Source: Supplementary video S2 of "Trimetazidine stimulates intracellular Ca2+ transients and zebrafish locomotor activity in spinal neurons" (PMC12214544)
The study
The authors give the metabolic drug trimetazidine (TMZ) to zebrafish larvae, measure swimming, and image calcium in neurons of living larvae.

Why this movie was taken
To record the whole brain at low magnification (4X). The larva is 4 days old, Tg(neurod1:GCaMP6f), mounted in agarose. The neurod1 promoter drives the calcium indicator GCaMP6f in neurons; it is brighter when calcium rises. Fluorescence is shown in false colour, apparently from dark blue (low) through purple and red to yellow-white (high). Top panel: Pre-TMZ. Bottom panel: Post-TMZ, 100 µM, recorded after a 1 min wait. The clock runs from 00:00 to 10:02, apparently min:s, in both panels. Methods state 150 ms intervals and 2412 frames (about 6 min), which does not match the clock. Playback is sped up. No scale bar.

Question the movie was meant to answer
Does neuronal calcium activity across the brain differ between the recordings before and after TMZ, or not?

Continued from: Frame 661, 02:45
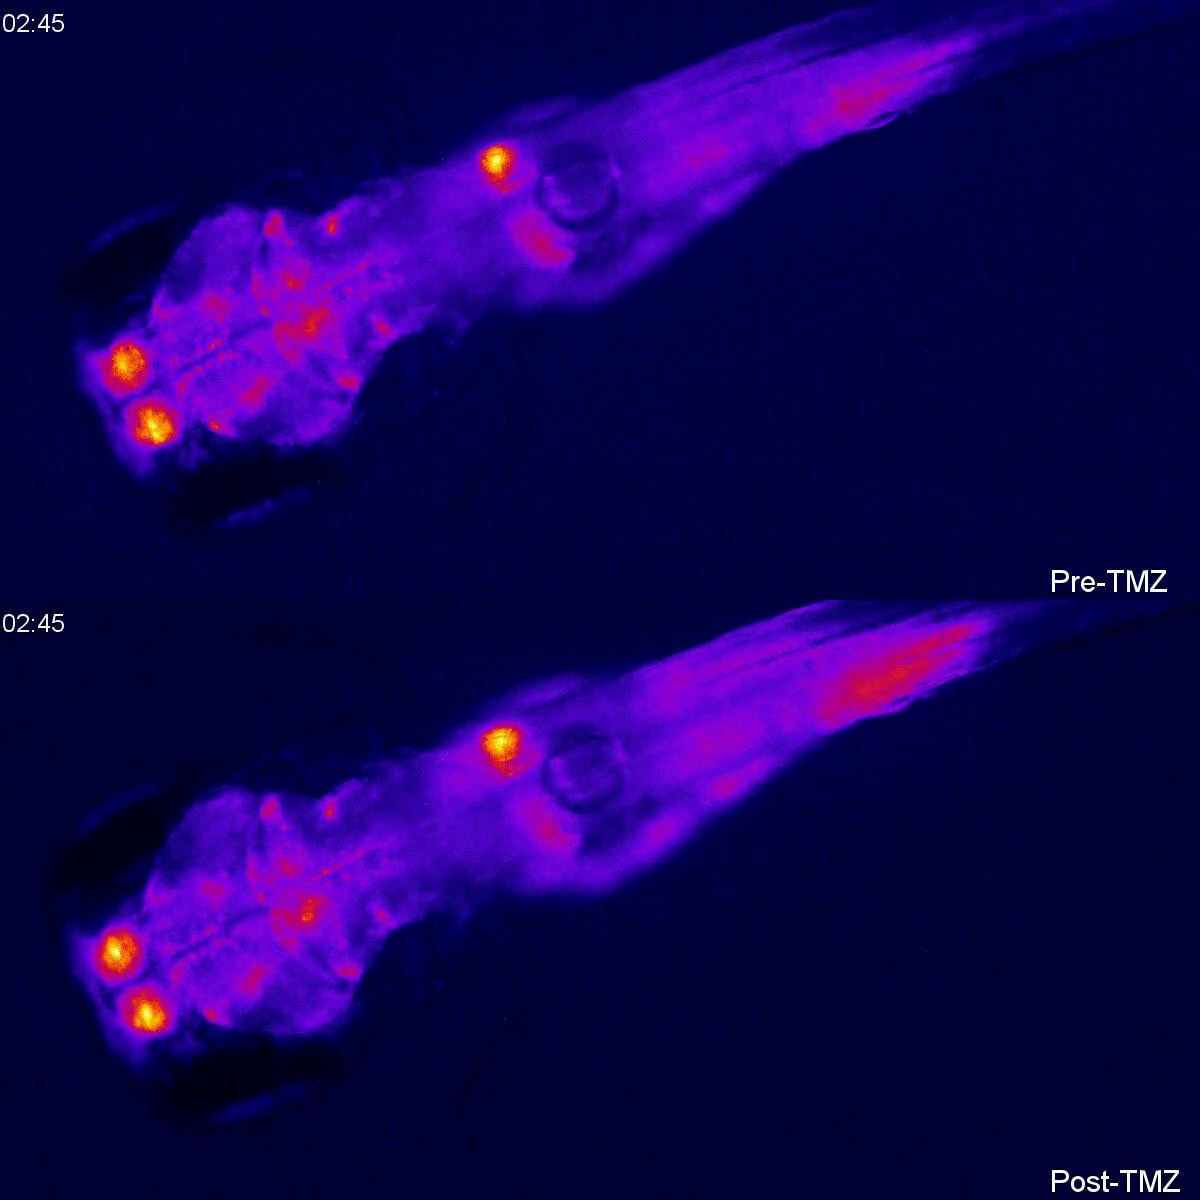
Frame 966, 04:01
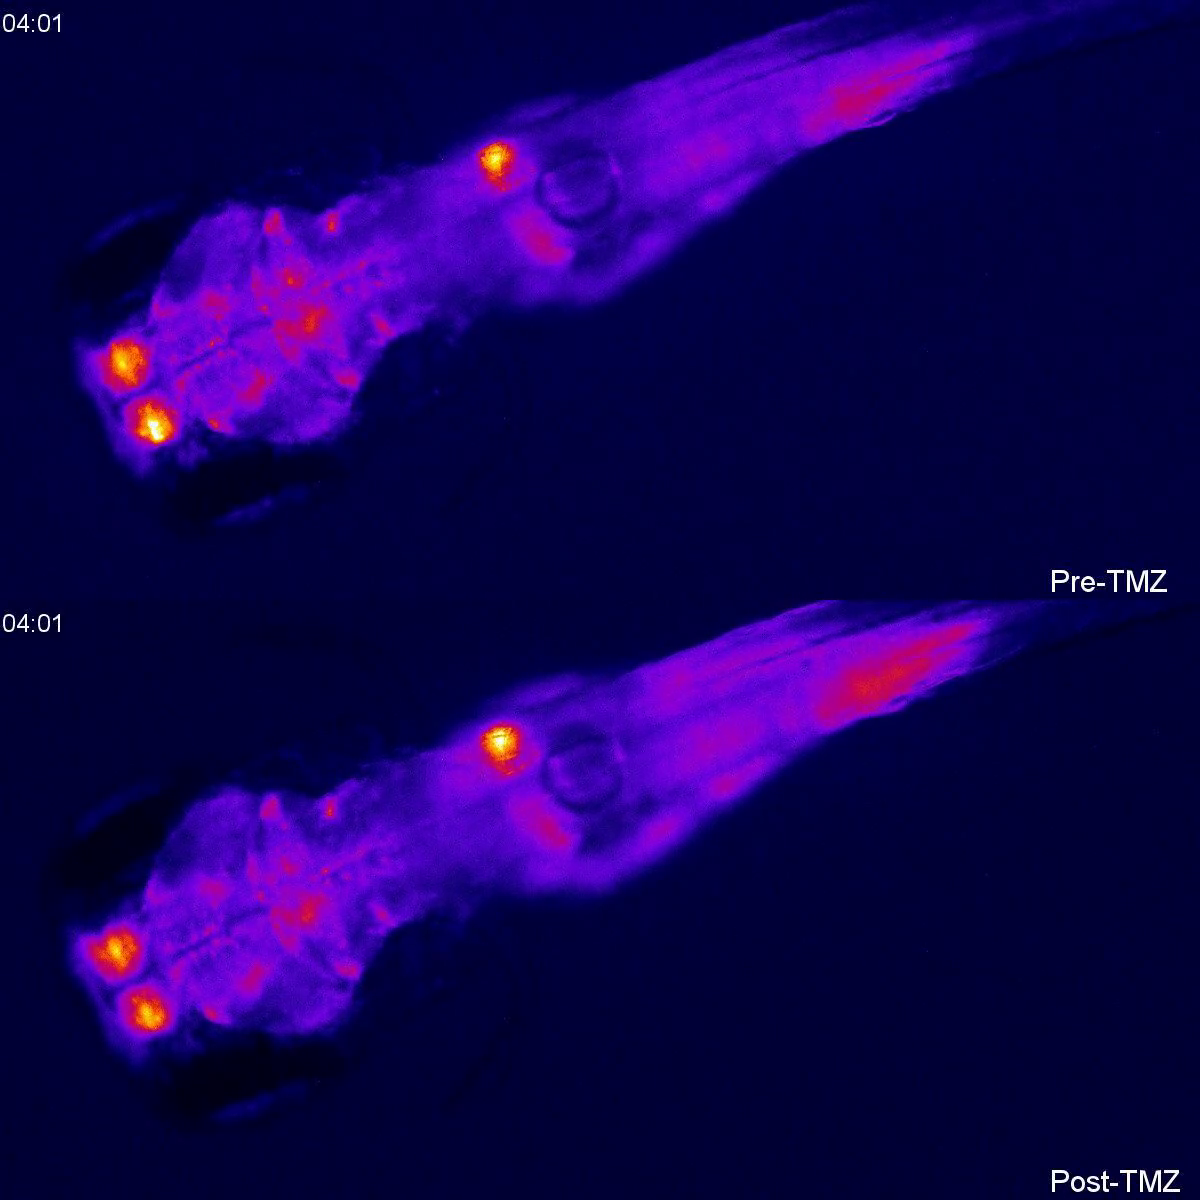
Post-TMZ, the hindbrain neurons fire together a third time. GCaMP6f begins to rise at 03:36, reaches about 20% above rest in the caudal hindbrain and 27% where it meets the spinal cord at 03:37, holds for three to four seconds, and is near rest by about 03:47. The front lateral spots, probably sensory ganglia, gain about 15%, whereas the rear pair gains about 7%, little more than its flicker. The swim bladder jolts slightly, less than in the pre-TMZ burst, so this could be a weak swim attempt.

Pre-TMZ, the right caudal hindbrain brightens alone at 03:27, by nearly 20%, and fades over about ten seconds. The front lateral spot on the same side rises by about 9%, and the body does not move. It repeats the one-sided bouts of the first minute, so this side has its own activity that need not grow into a two-sided motor burst.

Post-TMZ, the presumed olfactory organs and central hindbrain patch dim a little further, while the islet brightens; opposite trends in different tissues leave room for focus shifts or slow endocrine calcium changes. Pre-TMZ, the posterior trunk patch keeps brightening gradually and post-TMZ it stays nearly steady.

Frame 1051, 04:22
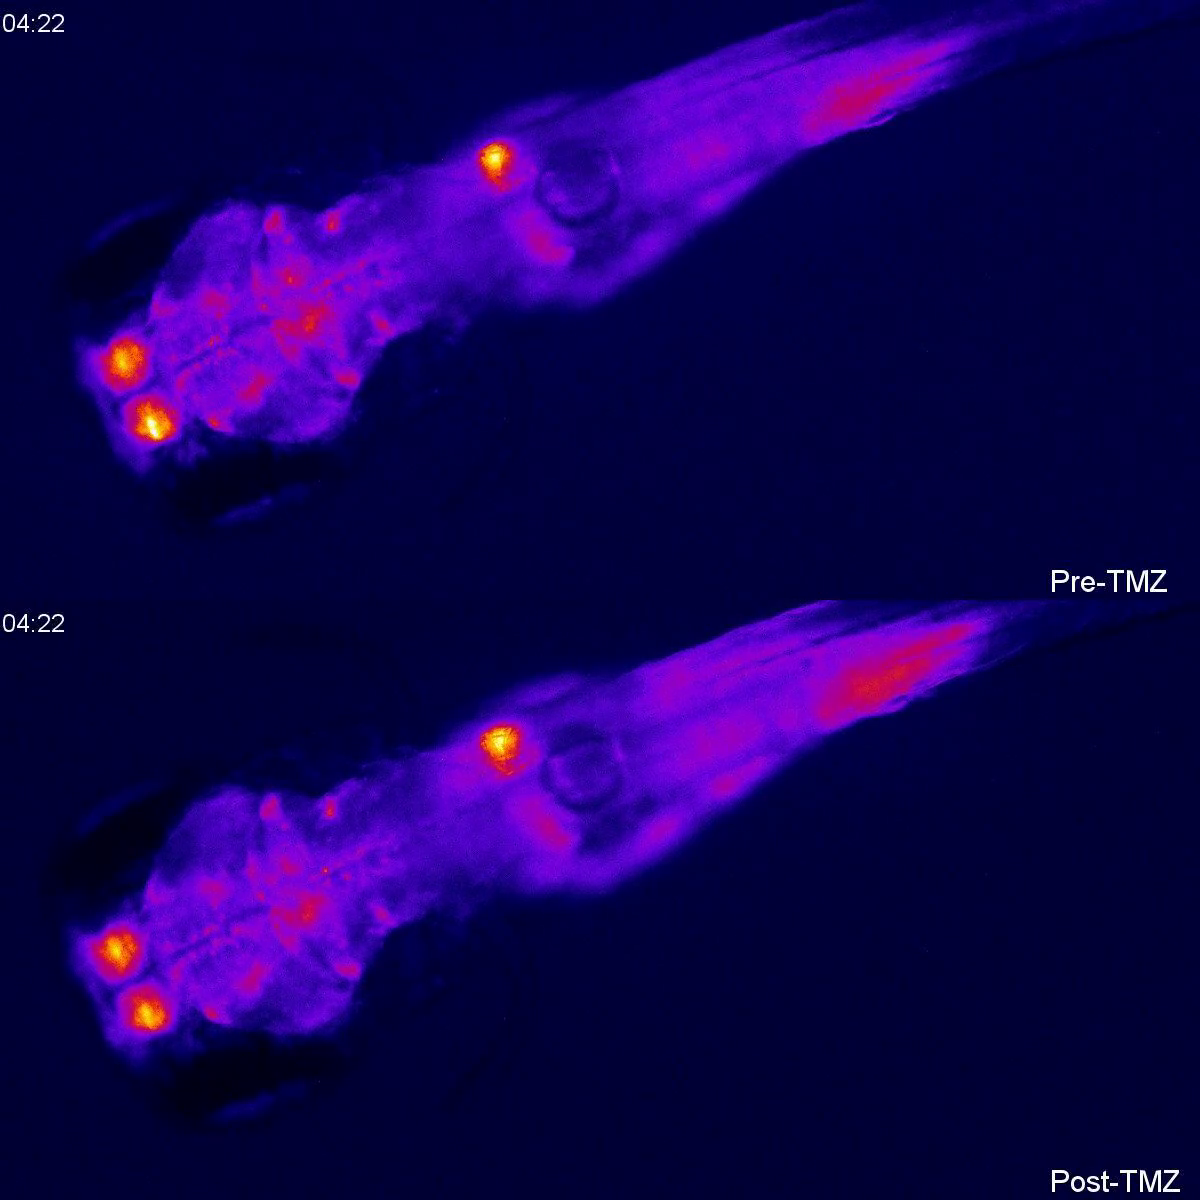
Pre-TMZ, hindbrain neurons fire weakly together at 04:05, raising GCaMP6f by about 10% on the left of the caudal hindbrain and about 5% on the right. The left front lateral spot, probably a sensory ganglion, rises by about 8%. The signal is back near rest within four seconds and the swim bladder barely moves, so this is probably recruitment of part of the motor network, too weak to drive a swim. The larger burst at 01:07 therefore sits at the strong end of a range rather than being all-or-none.

Otherwise neurons in both recordings stay at their resting summed calcium. Forebrain, tectal lobes and the presumed cranial ganglia keep their patterns, and post-TMZ no population event appears in these 21 seconds.

Post-TMZ, a pinpoint beside the hindbrain midline is slightly brighter at 04:22. It could be one neuron or small cluster firing, but it is barely above noise.

The presumed olfactory organs and islet show no sustained dimming, so bleaching is negligible over this interval. The quiet seconds themselves show no drug effect, since both brains spend most of their time at rest.

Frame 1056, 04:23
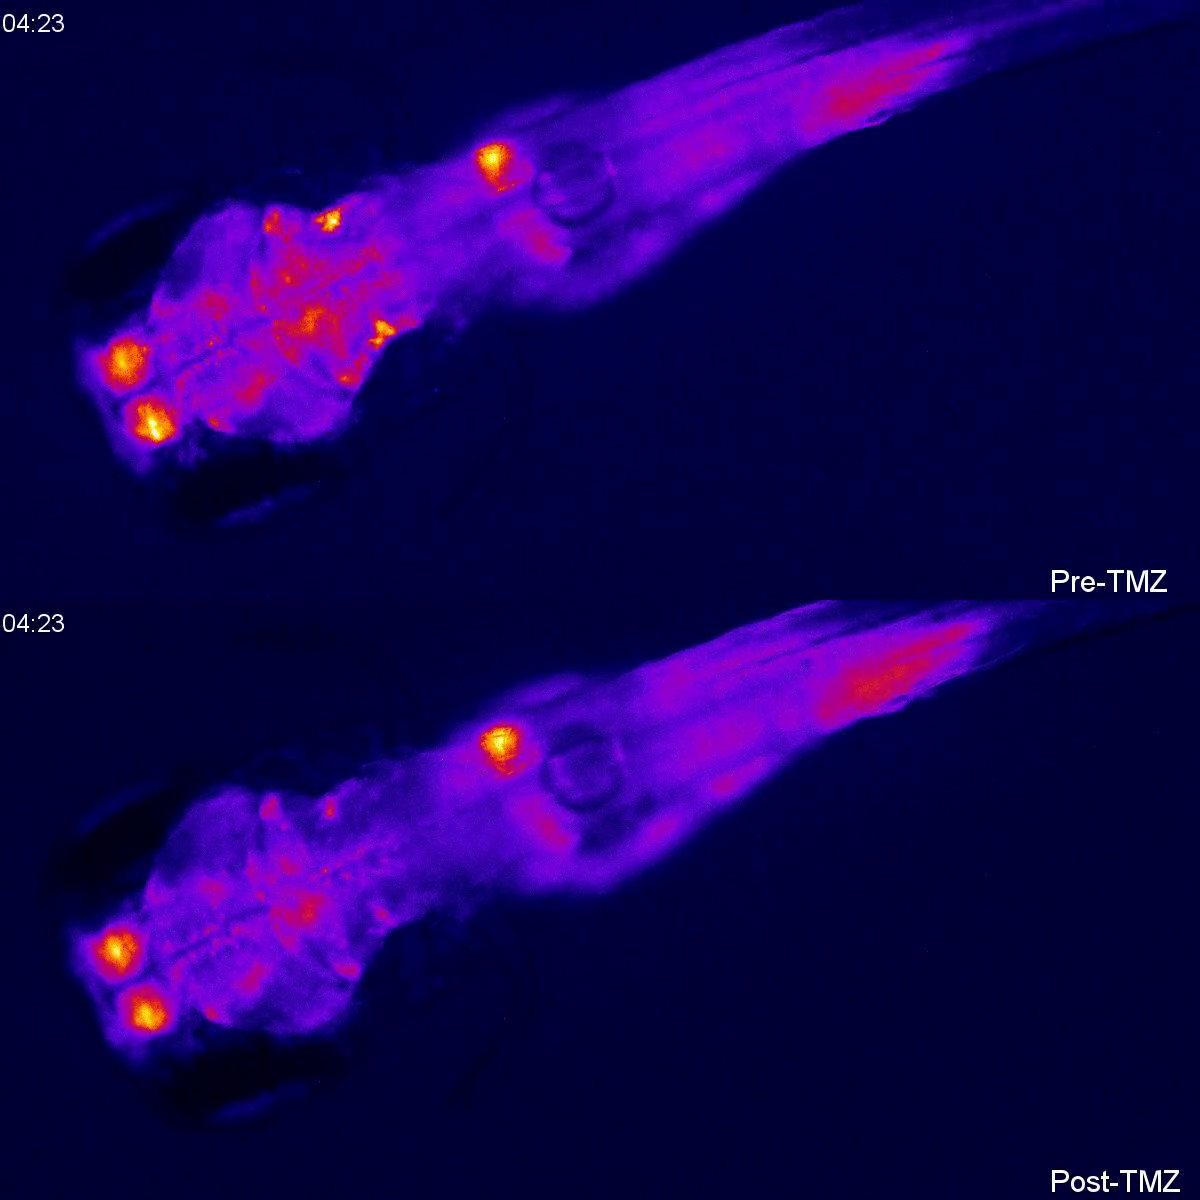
Pre-TMZ, the hindbrain neurons fire together strongly again: within about a second GCaMP6f rises by about 35 to 50% on both sides of the midline and 40% where the hindbrain meets the spinal cord, while the tectal lobes and forebrain gain only 12 to 15%. The strongest relative rise, close to a doubling, is in the rear pair of lateral spots, probably cranial sensory ganglia, perhaps posterior lateral line or vagal; the front pair rises by about 30%. The presumed olfactory organs stay steady, so this is not an illumination change.

The swim bladder and neighbouring gut jolt, supporting a swim attempt or struggle. The ganglia may have triggered it or sensed the resulting movement; they rise together with the hindbrain here, so the order stays open. In tadpoles, copies of the motor command damp lateral-line afferents during swimming [PMC4569702], so feedback through a lateral-line ganglion would have to break through that. The resemblance to 01:07 suggests the same motor circuit was recruited.

Post-TMZ, the brain is at rest and the pinpoint beside the midline is gone. So far there have been two large bursts before the drug and three weaker ones after it, so the difference is in strength rather than in number.

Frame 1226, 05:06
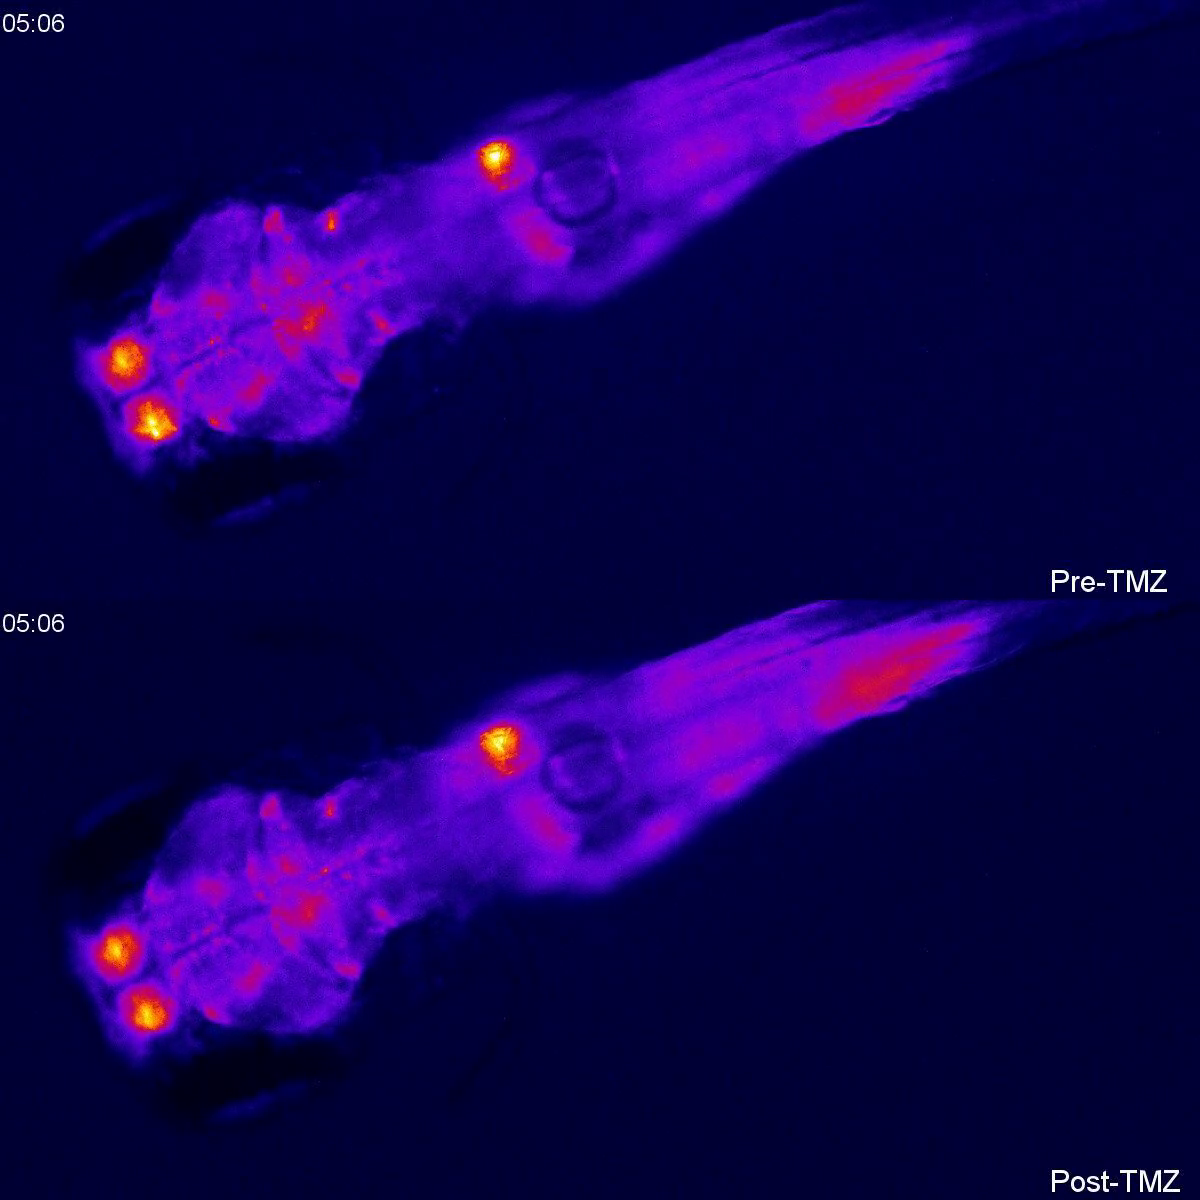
Pre-TMZ, the hindbrain neurons end their second large burst and clear the calcium it admitted: eight seconds later, at 04:31, GCaMP6f is nearly back to rest in the hindbrain and rostral cord. The rear lateral spots, probably sensory ganglia, recover far more slowly. Both remain about 20 to 25% up at 04:31, 10 to 20% up at 04:42, and near rest only around 04:57. These cells therefore either went on firing after the motor command ended or had taken in much more calcium, as their near doubling suggests. A pinpoint near the forebrain midline is also bright from 04:28 to 04:36, long enough to suggest one active cell rather than noise. No wave spreads through the brain, so the circuit probably fires one brief motor command and resets.

The swim bladder and islet, smeared at 04:23, are sharp again once the burst ends, which strengthens the case that the body moved during it. From about 05:00 the brain is at rest.

Post-TMZ, the brain shows no population event in these 43 seconds. A pinpoint beside the hindbrain midline brightens slightly by 05:06, perhaps one cell or pixel noise.

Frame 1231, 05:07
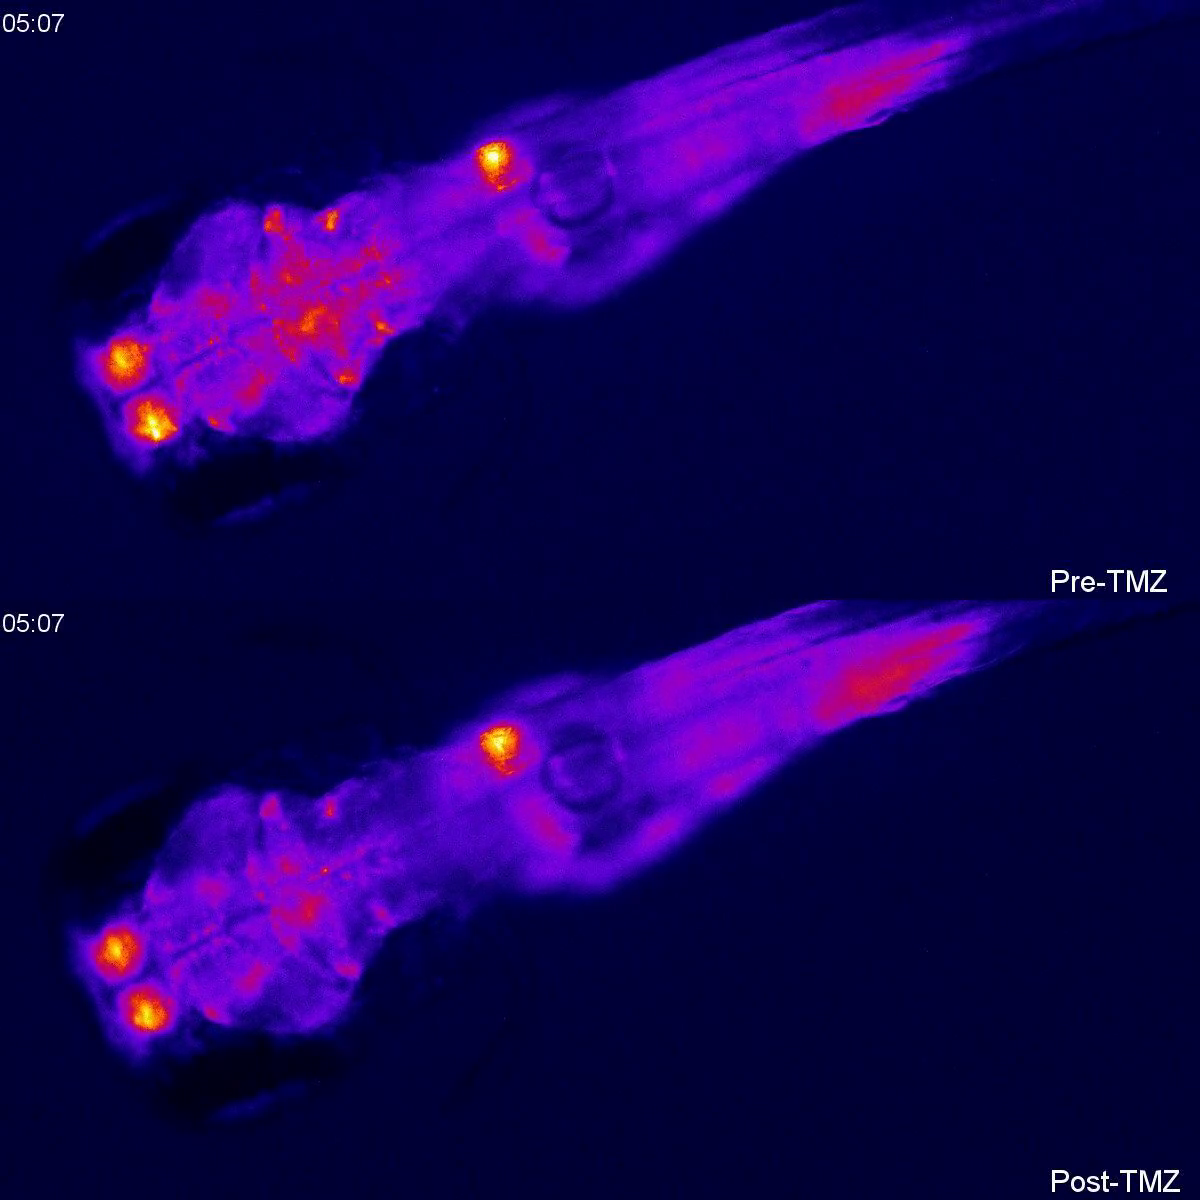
Pre-TMZ, the hindbrain neurons fire together in a third large burst, raising their calcium within about a second. GCaMP6f rises by about 35 to 50% on both sides of the midline and just as strongly where the hindbrain meets the spinal cord. Both pairs of lateral spots, probably cranial sensory ganglia, gain 25 to 35%, while the forebrain and tectum gain only about 10%. The swim bladder and gut shift while the head stays in place, so this again fits a motor command moving the trunk against the agarose. Ganglion activity could be its trigger or movement feedback.

This burst follows the second by 44 s, whereas the first two were over 3 min apart. The timing therefore looks irregular, as expected of spontaneous swim attempts rather than a fixed rhythm.

Post-TMZ, the brain stays at rest. Its pinpoint beside the midline persists, making random pixel noise less likely; one active cell or a fixed bright speck remains possible. Each recording has now shown three population bursts, so their number gives no hint of quieter activity after TMZ. What differs is that the post-TMZ bursts were weaker and left the rear ganglia nearly silent.

